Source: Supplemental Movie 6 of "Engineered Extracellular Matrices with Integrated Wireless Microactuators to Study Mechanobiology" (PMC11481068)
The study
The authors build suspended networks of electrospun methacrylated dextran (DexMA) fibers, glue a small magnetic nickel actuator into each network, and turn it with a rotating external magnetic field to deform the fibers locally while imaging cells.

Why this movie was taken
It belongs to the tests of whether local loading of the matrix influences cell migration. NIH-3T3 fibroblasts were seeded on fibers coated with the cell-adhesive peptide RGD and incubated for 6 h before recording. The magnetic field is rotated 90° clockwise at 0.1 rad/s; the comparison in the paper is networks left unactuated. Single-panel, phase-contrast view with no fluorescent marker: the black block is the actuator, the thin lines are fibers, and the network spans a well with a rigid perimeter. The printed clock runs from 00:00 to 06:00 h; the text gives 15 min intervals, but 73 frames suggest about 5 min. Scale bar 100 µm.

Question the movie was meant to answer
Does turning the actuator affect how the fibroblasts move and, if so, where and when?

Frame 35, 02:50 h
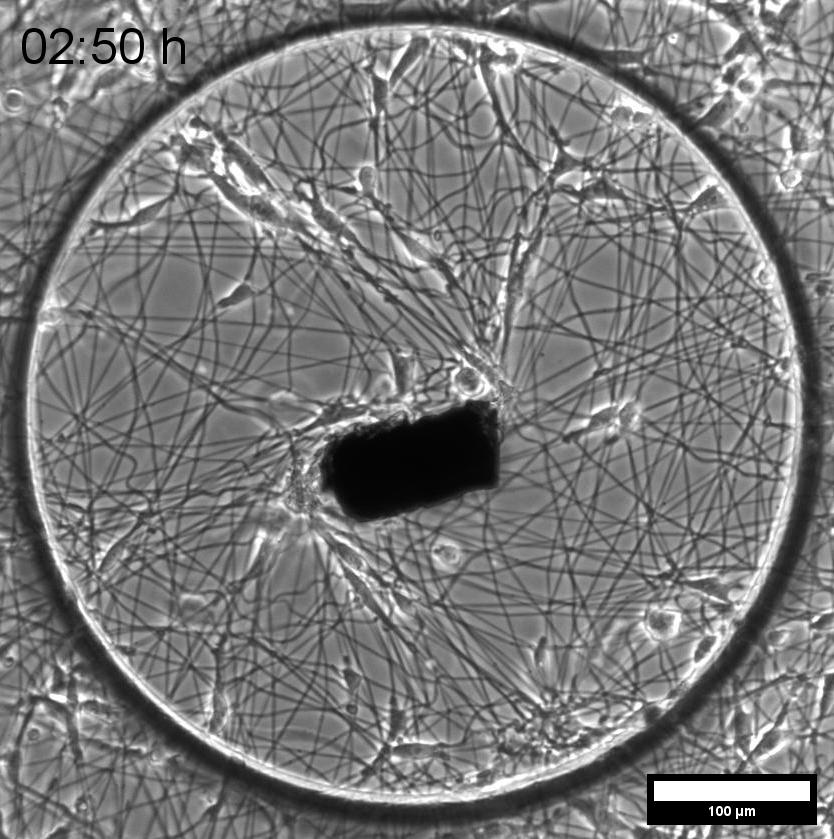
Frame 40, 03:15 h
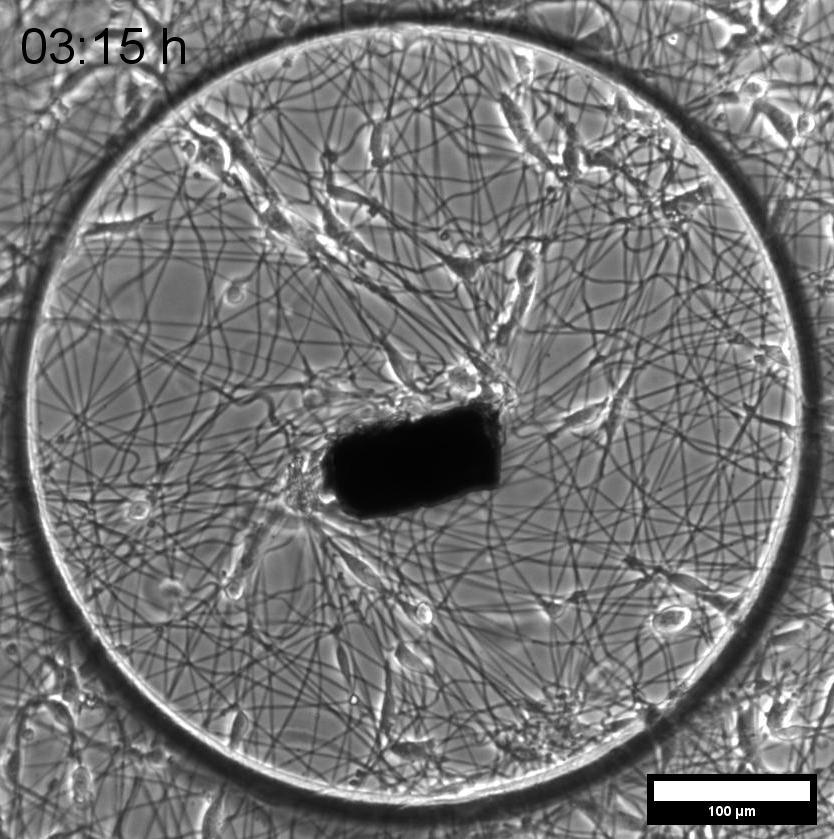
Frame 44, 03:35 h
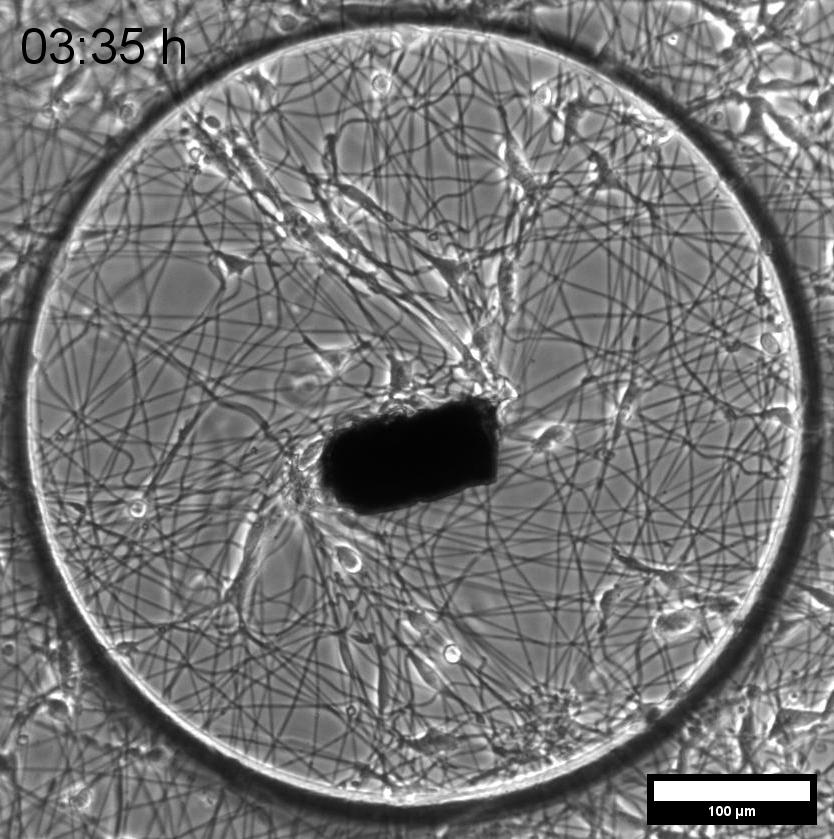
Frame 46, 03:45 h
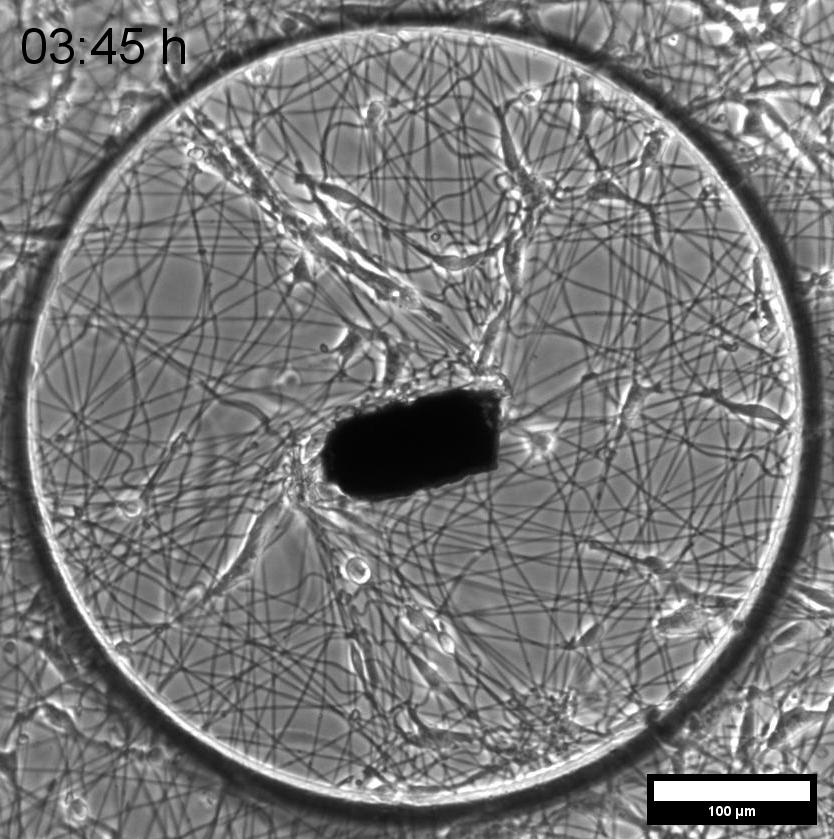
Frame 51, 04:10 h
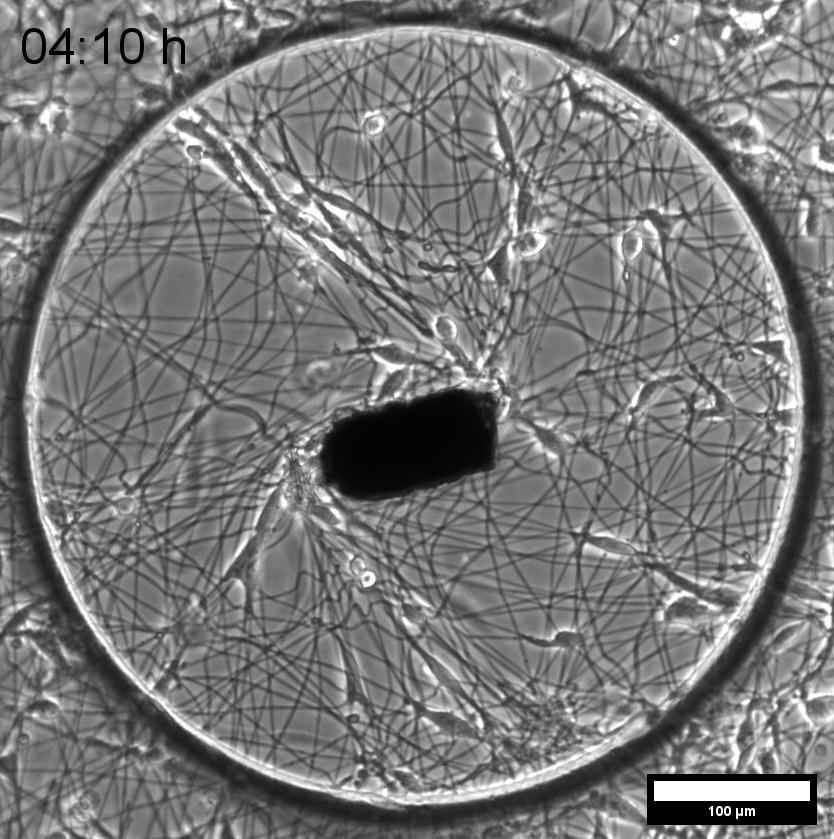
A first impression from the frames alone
A triangular cell stays nearly still for about 90 min in the crumpled zone while spindles cycle on the taut track. Frames: from 02:40 to about 04:10 a triangular cell with concave edges holds nearly the same place on the block's flank, with tethers reaching the bundle, and another branched cell joins it. Over the same interval bundle cells elongate, recoil about 60 µm, round and re-extend. This is the former bundle cell, so one cell apparently changed shape and stopped moving after leaving a taut track for buckled, wrapped fibers. Inference: local strain state may set both shape and persistence, with many slack directions stabilizing a multipolar, immobile cell. This is a more specific effect of loading than attraction to the block.

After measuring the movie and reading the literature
A fibroblast parks where fibers cross, as elsewhere
One fibroblast left the stretched fiber bundle and sat for about 95 minutes as a three- or four-cornered cell beside the turned block, but a few cells elsewhere in the same well and in the unturned control paused about as long, so this one pause cannot be credited to slack fibers.

Two limits first. Fiber tension was not measured, and no unselected count of pauses by fiber type could be made: I tried wide crops of both movies but could not keep most moving cells apart. What follows concerns one cell and a few hand-picked comparators.

The observation holds. A fibroblast travelling as a spindle along the lower edge of the stretched bundle reaches crossed, wavy fibers on the block's flank at about 02:35-02:40. It opens into a concave triangle or quadrilateral and stays until about 04:15. Frame-by-frame crops show one cell, not a succession, with some doubt at frames 40-42 where tracking scores drop. Its centroid has a radius of gyration of 6.3 µm, or 7.6 µm relative to the drifting block. It is not inert: it leans, straightens and becomes Y-shaped. Meanwhile a bundle cell recoils, by about 43 µm by eye rather than 60.

The inference that slack from loading made this cell multipolar and immobile is not supported. The first reader named equally long pauses on other tracks as refuting evidence, and four hand-picked cells show comparable ones. In the same well, a spindle on a strand joined to the bundle stays 80 min with gyration 5.4 µm, and a partly rounded cell in ordinary mesh moves about 1 µm net in 105 min. In the unturned control, a multipolar cell holds for 135 min with gyration 6.0 µm and a spindle-like one for 150 min with 5.2 µm. The control is free of loading but not of slack, because swelling also buckles fibers. So this rejects a need for loading more firmly than any role of slack.

My preferred reading, about 65%, is contact guidance at a node: several fiber directions give a multipolar cell. Coherence is 0.5-0.8 in the bundle and 0.1-0.3 where the cell stopped, before it arrived. Not everything fits. Spindle-like cells also pause, so a multipolar shape is not required; the control's multipolar cell abuts a rounded object; and a cell in low-coherence mesh changed shape repeatedly and moved 13.5 µm per 5 min. The shape change at the boundary is 1 of 1 cell seen crossing.

The elements are known. Stable triangular or rhombic fibroblasts at fiber crossings are described in PMC12300551, and loss of persistence on nets in PMC5809563. The source paper reports the counterpart: aligned fibers give elongated, faster, more persistent cells, more slingshot events, and rotation buckles fibers. It does not sort cells by slack and taut zone. What is left is an anecdote.

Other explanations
1. Slack fibers as such stabilize an immobile multipolar cell (first reader). For: wavy, low-coherence fibers in the zone. Against: comparable pauses in 4 hand-picked cells outside the zone: C1, a spindle on a strand joined to the bundle (frames 36-52, 80 min, gyration 5.4 µm); D in ordinary mesh (net 1.3 µm over frames 2-23, 105 min; partly rounded, so perhaps in a different state); K1 and K3 in the unturned control. On the lower stretched strands, by eye only, a long cell at about (260,560) holds over frames 42-52 and a spindle at about (350,670) over about 38-52. Caveat: the paper says swelling buckles fibers even without turning, so the control is free of loading, not free of slack. The comparison rejects a need for loading more firmly than any role of slack. About 15%.
2. Caught between the bundle edge and the rigid glued block. For: the lower end touches the wrapped block fibers in most frames. Against: C1 and D are not against the block. About 12%.
3. Cell-intrinsic slow phase or contact with the second cell. Against: no rounding or division seen; the second cell arrived about 45 min after A stopped. About 7%.
4. Several cells replacing one another. Frame-by-frame viewing speaks against it; small doubt at frames 40-42. About 1%.

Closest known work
Nearest: PMC12300551 (opened at passages): skin fibroblasts usually take stable triangular or rhombic shapes at crossings and spindles on single fibers. Same shape rule; differs in cell type and unactuated fibers. What is left as new here: only that one 3T3 cell did this beside a turned actuator.
PMC5809563 (opened at passages): glioblastoma cells on suspended nanofibers are spindle on single fibers and polygonal on nets; persistence is long on parallel fibers and near zero on nets. Differs in cell type and no loading.
PMC6481732 (opened at passages): NIH-3T3 on printed lines; alignment gives uniaxial shape, speed and persistence. Same cell line; flat substrate.
PMC6414652 (opened at passages): NIH-3T3 in soft synthetic fiber matrices from the group the source paper cites; stretch-and-recoil migration on aligned and non-aligned matrices. Matches the bundle recoil; no turned block.
PMC8242362 and PMC7374753 (abstracts in checks only, not opened): alignment-guided spreading; lateral protrusions that engage neighboring fibers.

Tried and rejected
Replacement of several cells: not seen in frame-by-frame crops. Block drift as the source of apparent stillness: measured and subtracted; A's gyration rises from 6.3 to 7.6 µm and C1's from 5.4 to 8.2 µm, so the two remain alike. Duplicate or frozen frames: consecutive differences 7.7-21, never near zero. A round object at the bundle's rim end (C2; net 7.8 µm over frames 42-58) may be dead or trapped and is not counted. A check failed on a scale-bar line and was redone as a check. A census of all cells was attempted with wide crops of both movies: identities could not be kept for most moving cells, so no dwell-time statistic is given. Comparators were picked by eye because they stayed put; they show that such pauses exist, not how common they are.

